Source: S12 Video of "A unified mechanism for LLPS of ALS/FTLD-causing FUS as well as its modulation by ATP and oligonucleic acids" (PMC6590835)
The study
The authors use NMR and differential interference contrast (DIC) microscopy on purified, tag-free recombinant FUS and its fragments to study liquid–liquid phase separation, and what ATP and short nucleic acids do to it.

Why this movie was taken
It is one of a series in which a FUS fragment is mixed with RNA or single-stranded DNA at different molar ratios. Here the fragment is the C-terminal domain (CTD, residues 371–526), with its zinc finger unfolded by removing zinc, mixed 1:1 with 24-mer telomeric single-stranded DNA, (TTAGGG)4. There are no cells. The methods give 20 µM protein in 5 mM sodium phosphate, pH 6.0, 1 mM MgCl2, at 25 °C, in a 50 µl sample. Single panel, label-free grey DIC; no fluorescent marker. Any liquid droplets would show as round bodies with a bright and a dark side. Frame interval, duration and scale are not given; no clock or scale bar is visible in the frames seen.

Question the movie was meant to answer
What is the phase state of this protein–DNA mixture, and if droplets are present, what are their number, size and behaviour?

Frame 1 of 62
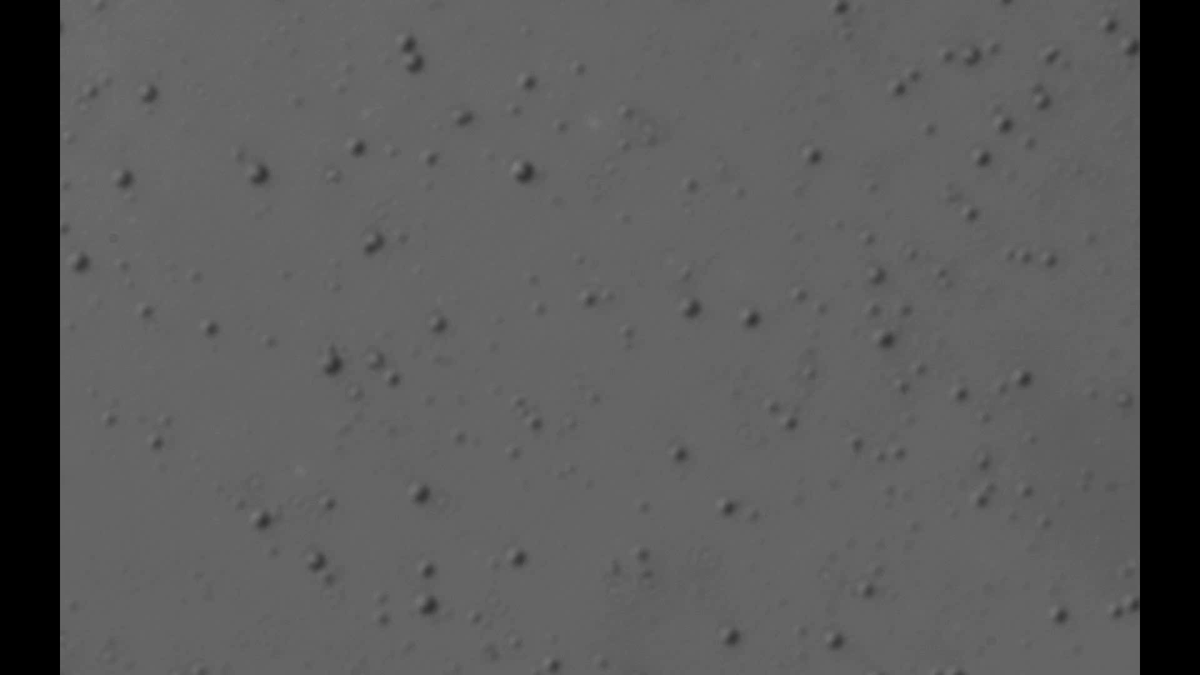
The mixture has already demixed into a protein–DNA-rich phase and a dilute surrounding solution: more than a hundred small bodies are scattered through the field, the clearer ones round with the bright and dark sides DIC gives to something optically denser than its surroundings. There are no cells here, only the FUS CTD and (TTAGGG)4. The CTD carries two arginine- and glycine-rich stretches (RGG2 and RGG3) flanking a zinc finger, which is unfolded here because zinc has been removed, and ends in the nuclear localization signal. In other work, RGG regions bind nucleic acids through arginine's charge and its contacts with bases. The 24-mer, with its many phosphates, can probably bridge several CTD molecules into a network that condenses. Such systems are often re-entrant, with excess nucleic acid dissolving the droplets, so the 1:1 mixture probes one point on that curve, without a folded finger contributing.

The bodies are small and dispersed, ranging from faint specks, some probably out of focus, to a few larger ones, suggesting limited growth so far. Several sit in touching pairs or carry a small neighbour, which could be fusion, adhesion or overlap in depth. Roundness favours liquid, but one frame cannot show fluidity; fusion and relaxation into a single sphere would.

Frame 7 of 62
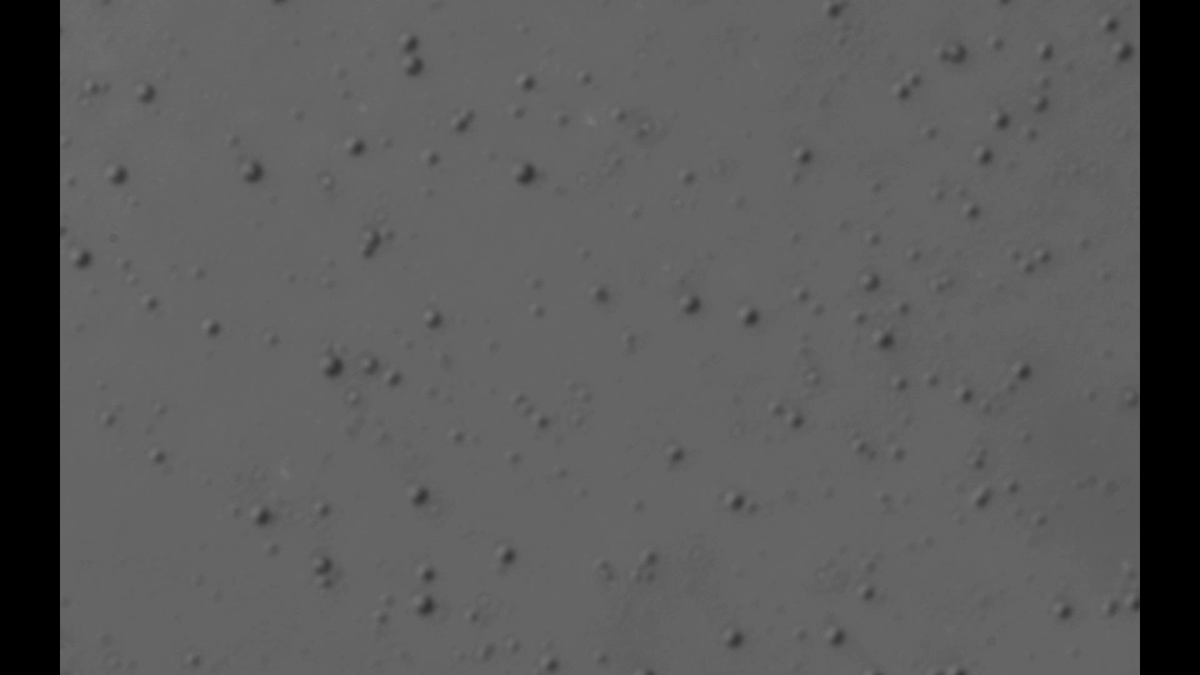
The droplets are suspended in the dilute phase and undergoing Brownian motion. Neighbours shift by small amounts in different directions, and several small ones wander further than the largest, which barely move. This argues against bulk flow and against one connected gel, though some large droplets may be slowed by resting near the glass. Overall number and size look much the same, so demixing seems largely complete and growth slow on this timescale.

Diffusion is bringing some droplets together. Near the upper right, a larger droplet closes on a smaller neighbour until they appear to touch, still as two bodies. Near mid-field, a droplet and its small companion become a single round body, possibly by coalescence, although the companion could have moved behind it or out of focus. A cluster left of centre becomes more elongated and lobed rather than rounding up, and the upper-left pair stays separate. Contact therefore does not always lead to prompt fusion; surface charge or a viscous CTD–DNA network could slow it, and some apparent contacts may be overlap in depth.

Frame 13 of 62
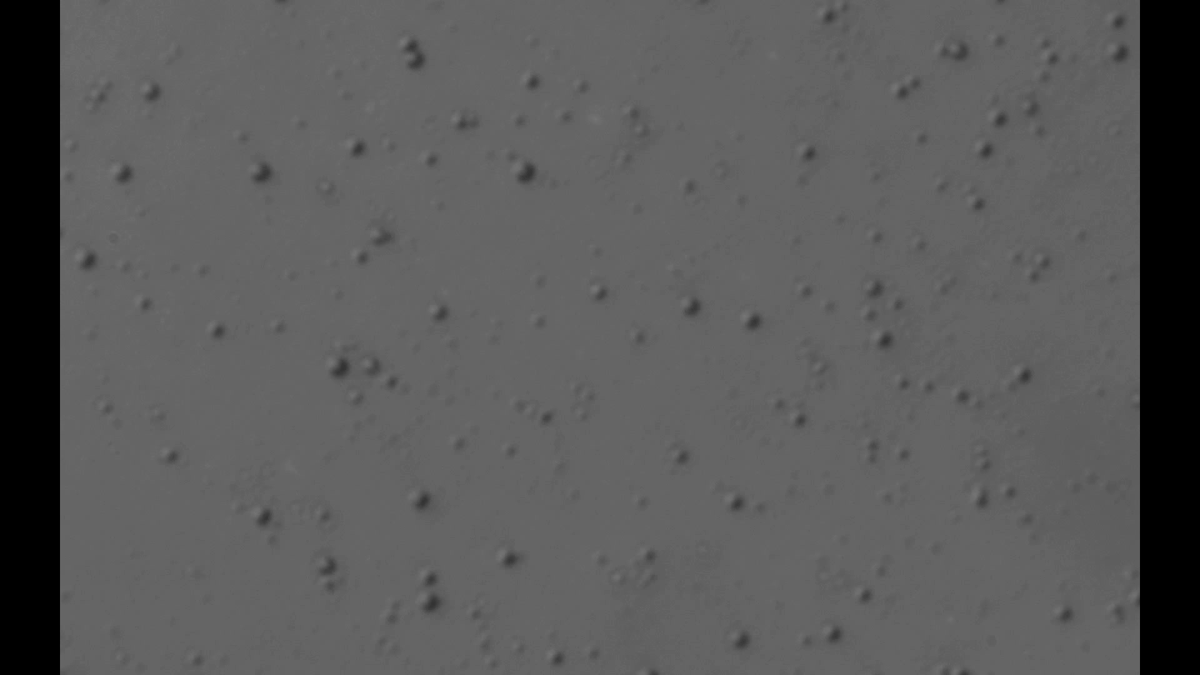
The droplets keep diffusing and meeting, but contact still does not lead to prompt fusion, and some encounters reverse. The mid-field companion that had vanished shows again at the edge of its droplet within a frame and lingers as a lobe before being lost once more, so it had been hidden rather than absorbed. The lobed cluster left of centre comes apart: its lower droplet moves steadily away until a clear gap opens. This corrects the earlier reading of that cluster as slow to round up, because at least that lobe was a separate droplet, either overlapping in depth or only weakly held. The upper-left pair draws closer until its outlines overlap, and the pair near the bottom also closes up, yet each remains two bodies. A barrier to coalescence, perhaps surface charge from the protein–DNA mix, would fit, but so would droplets at different depths.

Many left-side droplets, including large ones, shift a little to the right, while a few neighbours stay almost still. Weak local drift is therefore probably added to the Brownian motion, with the still ones perhaps resting on the glass. Number and size show no clear change, so coarsening remains slow.

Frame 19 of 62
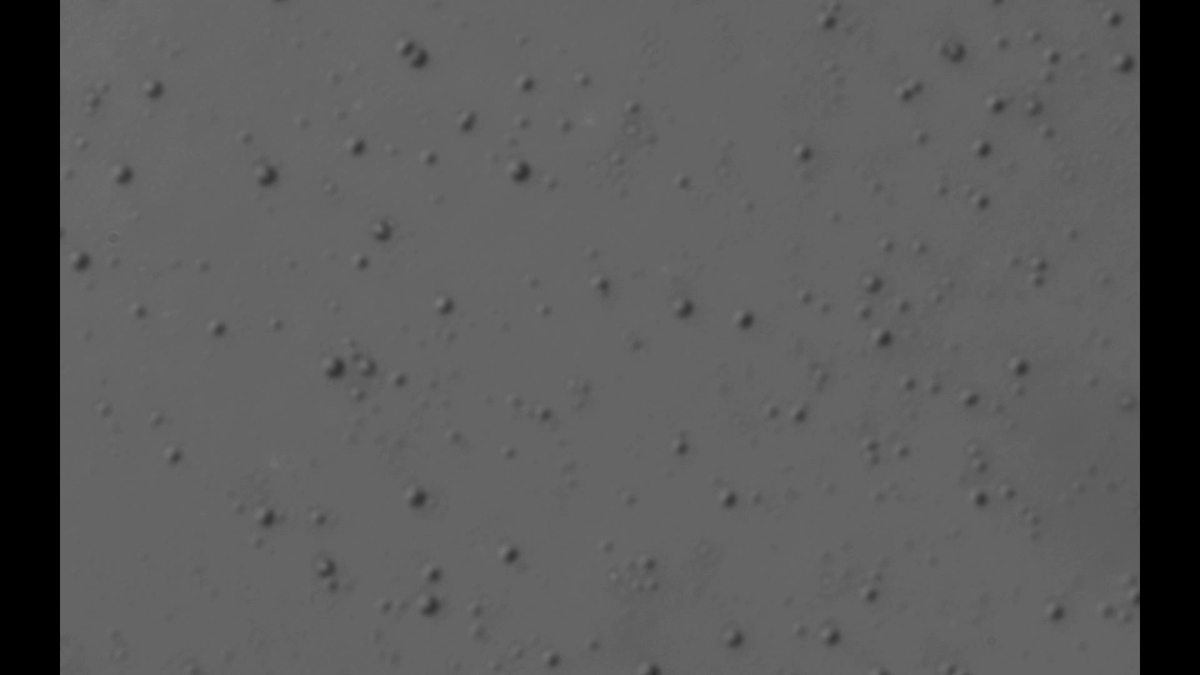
A few droplets now look as if they could be coalescing, but their shapes do not settle as a fused liquid drop should. In the upper left-centre, a touching pair becomes one body within two frames, then lengthens again, and its long axis turns from level to oblique by the end of the interval. Surface tension would round a merged drop up, so two partners still turning about each other, partly one behind the other, fit at least as well. Below and left of it, an irregular droplet with a small lobe becomes a single round one, and the larger droplet near the upper right that had closed on its neighbour now also looks like one body. Overlap in depth could mimic either.

The upper-left pair turns about its shared contact by some 30 degrees while the spacing of its two centres hardly changes. That fits adhesion with delayed merging better than chance overlap, where spacing and angle should vary alike. The bottom pair instead separates slightly. Small differences in surface charge or composition, or a thin film of dilute phase still to drain, may set the delay.

The rightward drift was not sustained: several central and right-hand droplets now shift left, so any flow is weak and variable. Overall number and size change little.

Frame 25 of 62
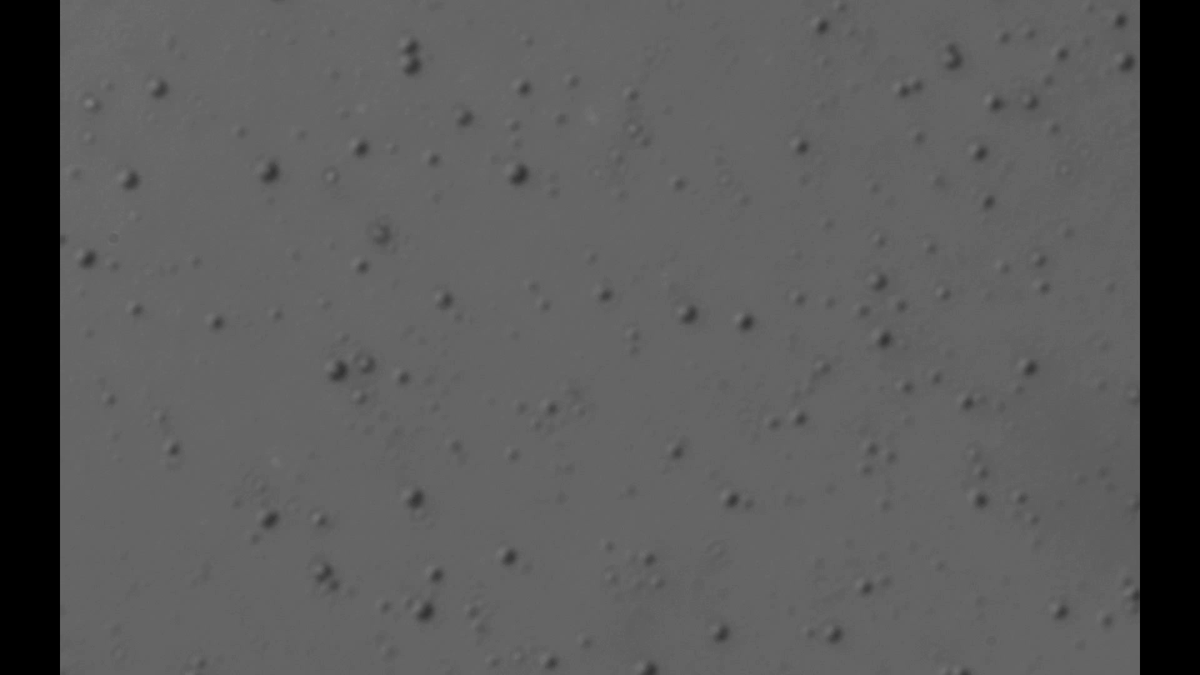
The droplets keep tumbling and moving in depth, and this interval weakens part of the case for fusion. Near the upper right, the large droplet I had read as possibly merged with its neighbour shows two distinct bodies again, with the small partner now on another side, so that was probably overlap in depth rather than coalescence. The body in the upper left-centre that formed from a touching pair stays single. It shortens and looks rounder for a few frames, then becomes slightly oblong again, so coalescence is possible but one partner hidden behind the other is not excluded.

The upper-left pair swings further, from oblique to nearly vertical, with its two droplets still in apparent contact and their spacing almost constant. Turning together without merging strengthens the case for adhesion with a barrier to fusion. Elsewhere the pair near the bottom and a small pair on the right drift further apart.

One droplet left of centre becomes blurred and ringed, as do some small ones, probably by moving out of focus rather than dissolving. Overall number and size barely change, so coarsening remains slow.

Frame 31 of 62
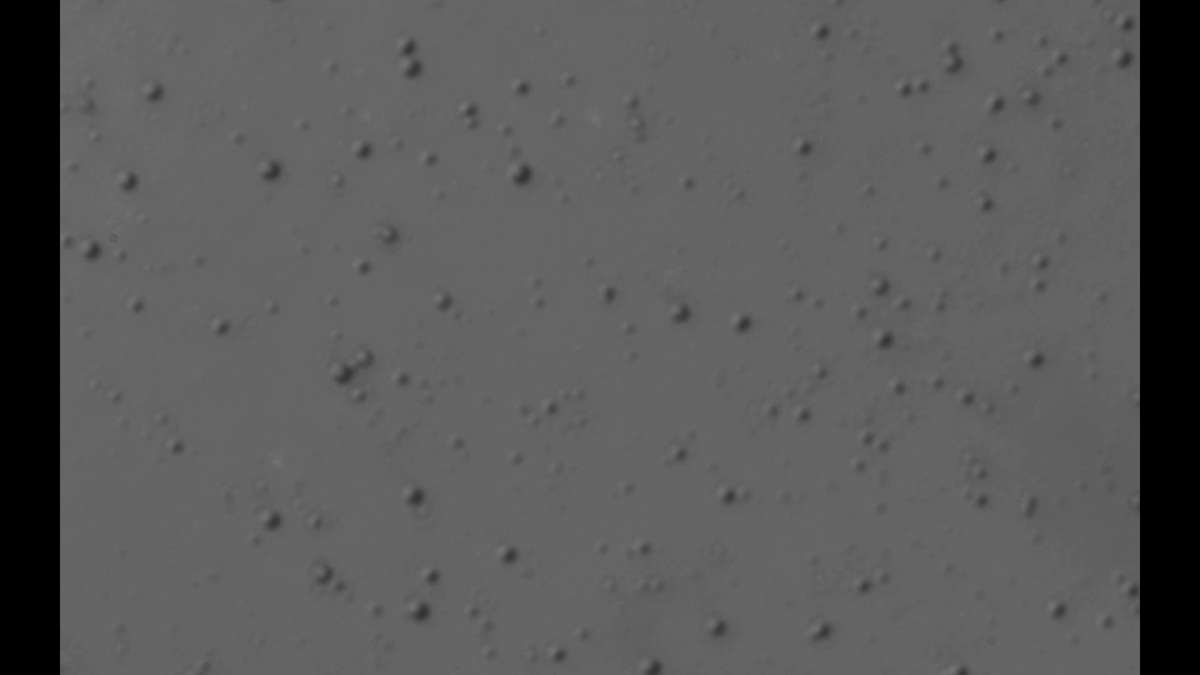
The droplets keep diffusing, touching and parting, and the best case for coalescence now fails. The body in the upper left-centre, apparently the one I had read as a possible fused pair, elongates and then resolves into two droplets. A truly fused liquid droplet would not split this way on its own, so its partners had probably overlapped in depth or only adhered.

Left of centre, a large droplet and its ringed neighbour close up over the first few frames, then stay in contact as two bodies. The upper-left pair also remains unmerged, while small pairs at lower left and upper right drift further apart. At the lower right, a droplet moves toward a tiny companion that is no longer distinct, so fusion or concealment is possible.

The blurred droplet left of centre regains some contrast, supporting movement in depth rather than dissolution. Overall number and size stay similar: the CTD–DNA droplets persist, but their fluidity remains unproven by fusion.

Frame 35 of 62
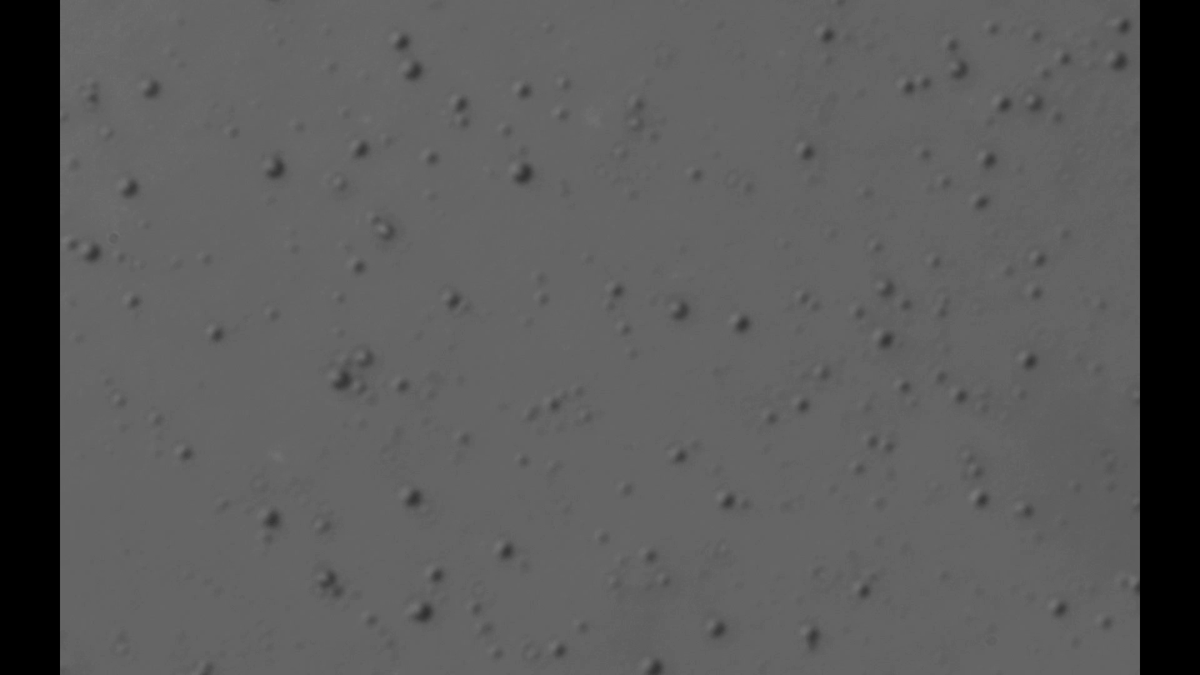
The longest-lived contact now gives way. The upper-left pair, which had turned together for many frames without merging, moves apart until a clear gap opens. My earlier reading of firm adhesion was therefore too strong: the two were either weakly, reversibly held or simply close neighbours at different depths. The upper-right pair and the two droplets in the upper left-centre also separate further, so neither had fused.

Another possible fusion reverses too. Near the bottom right, the droplet that had seemed to take in its tiny companion shows a lobe that swings round from its side to below it, most likely the same companion coming out from behind. New encounters form meanwhile. Left of centre, a small droplet drifts up against the large one while the ringed neighbour backs slightly away, and all three stay distinct. The blurred droplet above them gains a small companion at its edge, either an arriving droplet or one emerging from behind.

Thermal motion thus makes and breaks these contacts faster than droplets merge, probably because of surface charge or too little close contact. Overall number and size barely change, consistent with a slowly coarsening dispersion.

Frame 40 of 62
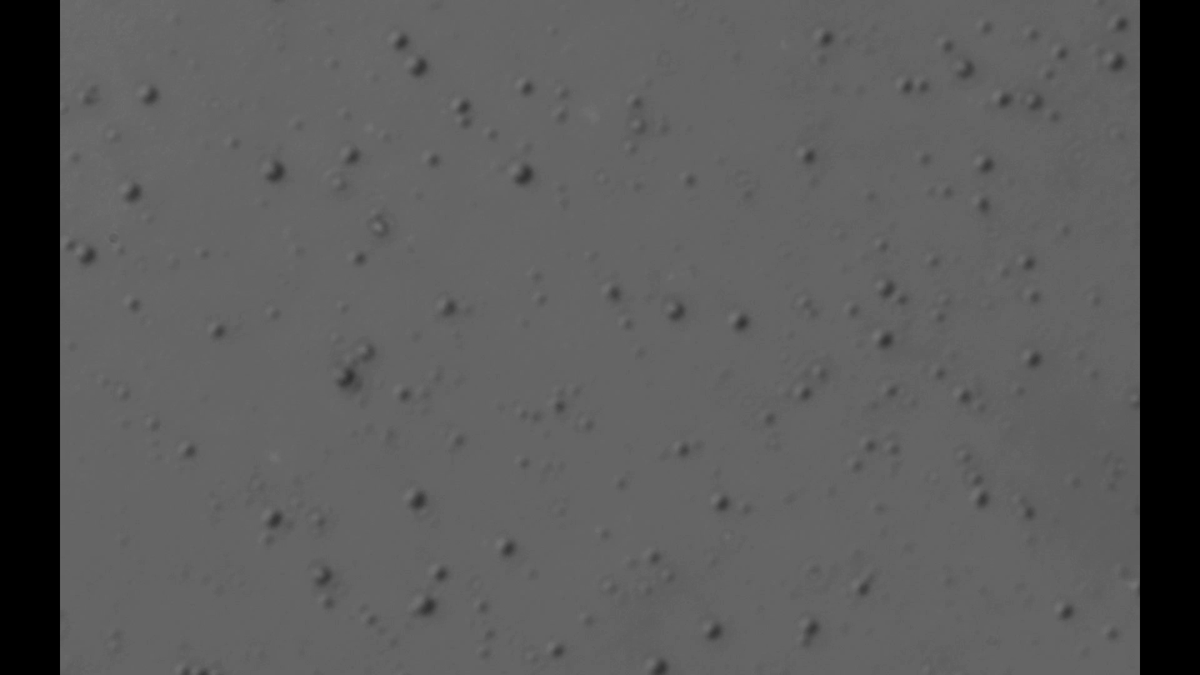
The droplets go on meeting and parting by diffusion, with one new candidate for coalescence. Left of centre, the small droplet that had drifted up against the large one loses its separate outline over the last few frames, leaving one body with a slightly uneven edge, while the ringed neighbour stays distinct. Coalescence would fit, but the small droplet may instead have slipped behind or out of focus, as happened in earlier cases that later came apart, and the large droplet has not visibly grown or rounded up.

Elsewhere contacts loosen. At the lower left, a droplet with a small lobe at its edge resolves into two bodies with a clear gap, so the lobe was a separate droplet. The blurred droplet's companion becomes hard to distinguish, while the droplet near the bottom right keeps its lobe.

Overall number and size barely change. The protein–DNA-rich phase therefore persists without noticeable dissolution, and encounters still rarely, if ever, lead to lasting fusion.

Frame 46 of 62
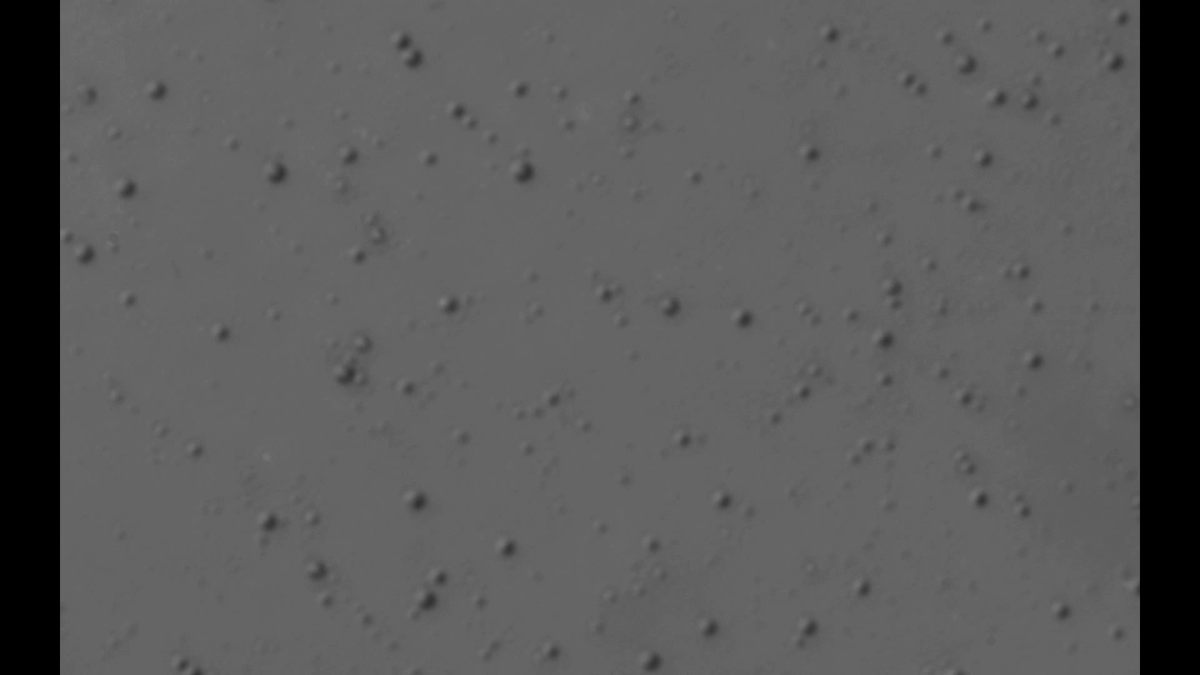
The latest coalescence candidate fails: left of centre, the small droplet that had lost its outline against the large one reappears beside it as a separate body, with the ringed neighbour still distinct. My suggestion of fusion there was therefore probably wrong; the small droplet had likely slipped behind or out of focus.

Encounters are also repeated. The upper-left pair, which had parted, drifts back until its two droplets touch again, still unmerged. Right of centre, a small droplet swings around beneath its larger neighbour without being absorbed, and farther right two small pairs close up. Meanwhile, the pair in the upper left-centre moves farther apart.

Such returns need no attraction, since Brownian neighbours often meet again, and some contacts may be only projected. Where droplets truly touch, surface charge or a draining film of dilute phase could still delay merging. Number and size barely change, so the CTD–DNA dispersion remains stable on this timescale; its round droplets fit a liquid, but fusion has not confirmed it.

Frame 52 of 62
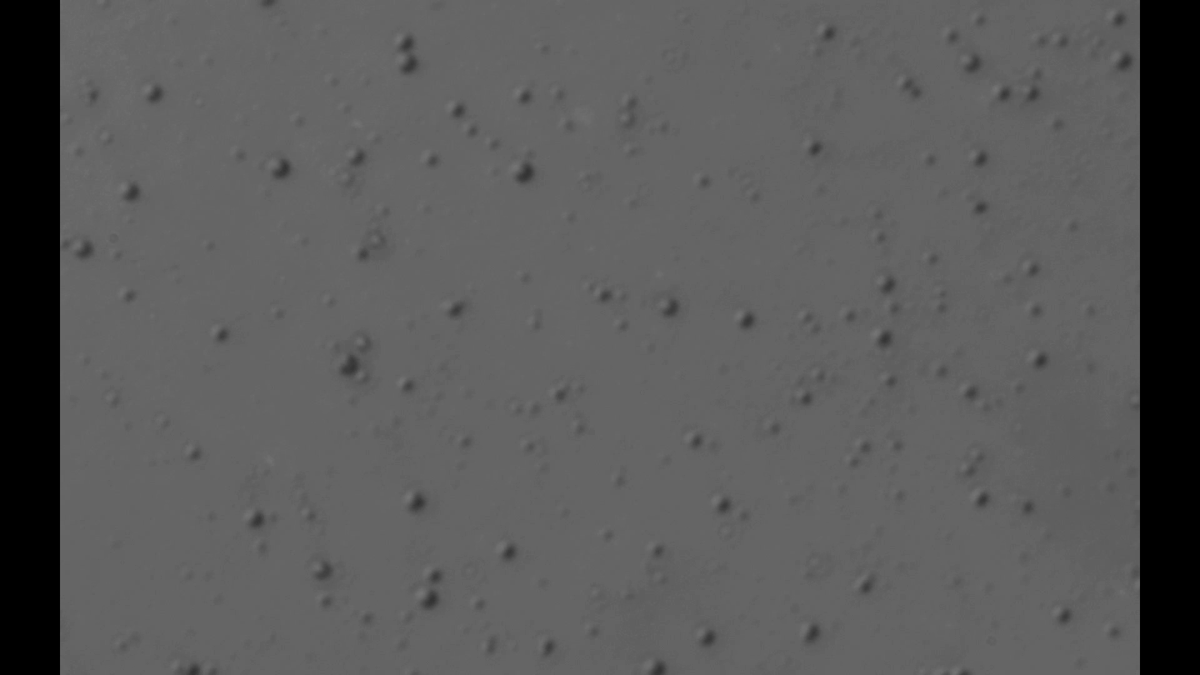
Brownian motion keeps rearranging the droplets, and apparent fusions form and reverse even within this interval. On the right, one of the small pairs that had been closing up becomes a single body for a few frames, then parts into two again, so its droplets had overlapped in depth or touched reversibly. In a second pair lower down, one partner fades nearly in place and leaves a faint remnant beside its neighbour, which suggests defocus more than absorption. The droplet near the bottom right loses its lobe and looks nearly round. Coalescence of a liquid CTD–DNA phase would produce that, but the lobe may have gone behind, as in earlier cases that reversed.

Left of centre, the large droplet briefly stretches toward its ringed neighbour, then looks more compact while a small droplet beside it stays distinct. It could have absorbed a tiny neighbour and relaxed, or one may simply have passed across it.

The upper-left pair swings to nearly vertical without merging, while upper left-centre and lower-left neighbours separate further. Contact still does not ensure fusion. Overall number and size remain similar, so the dispersion persists with little net coarsening.

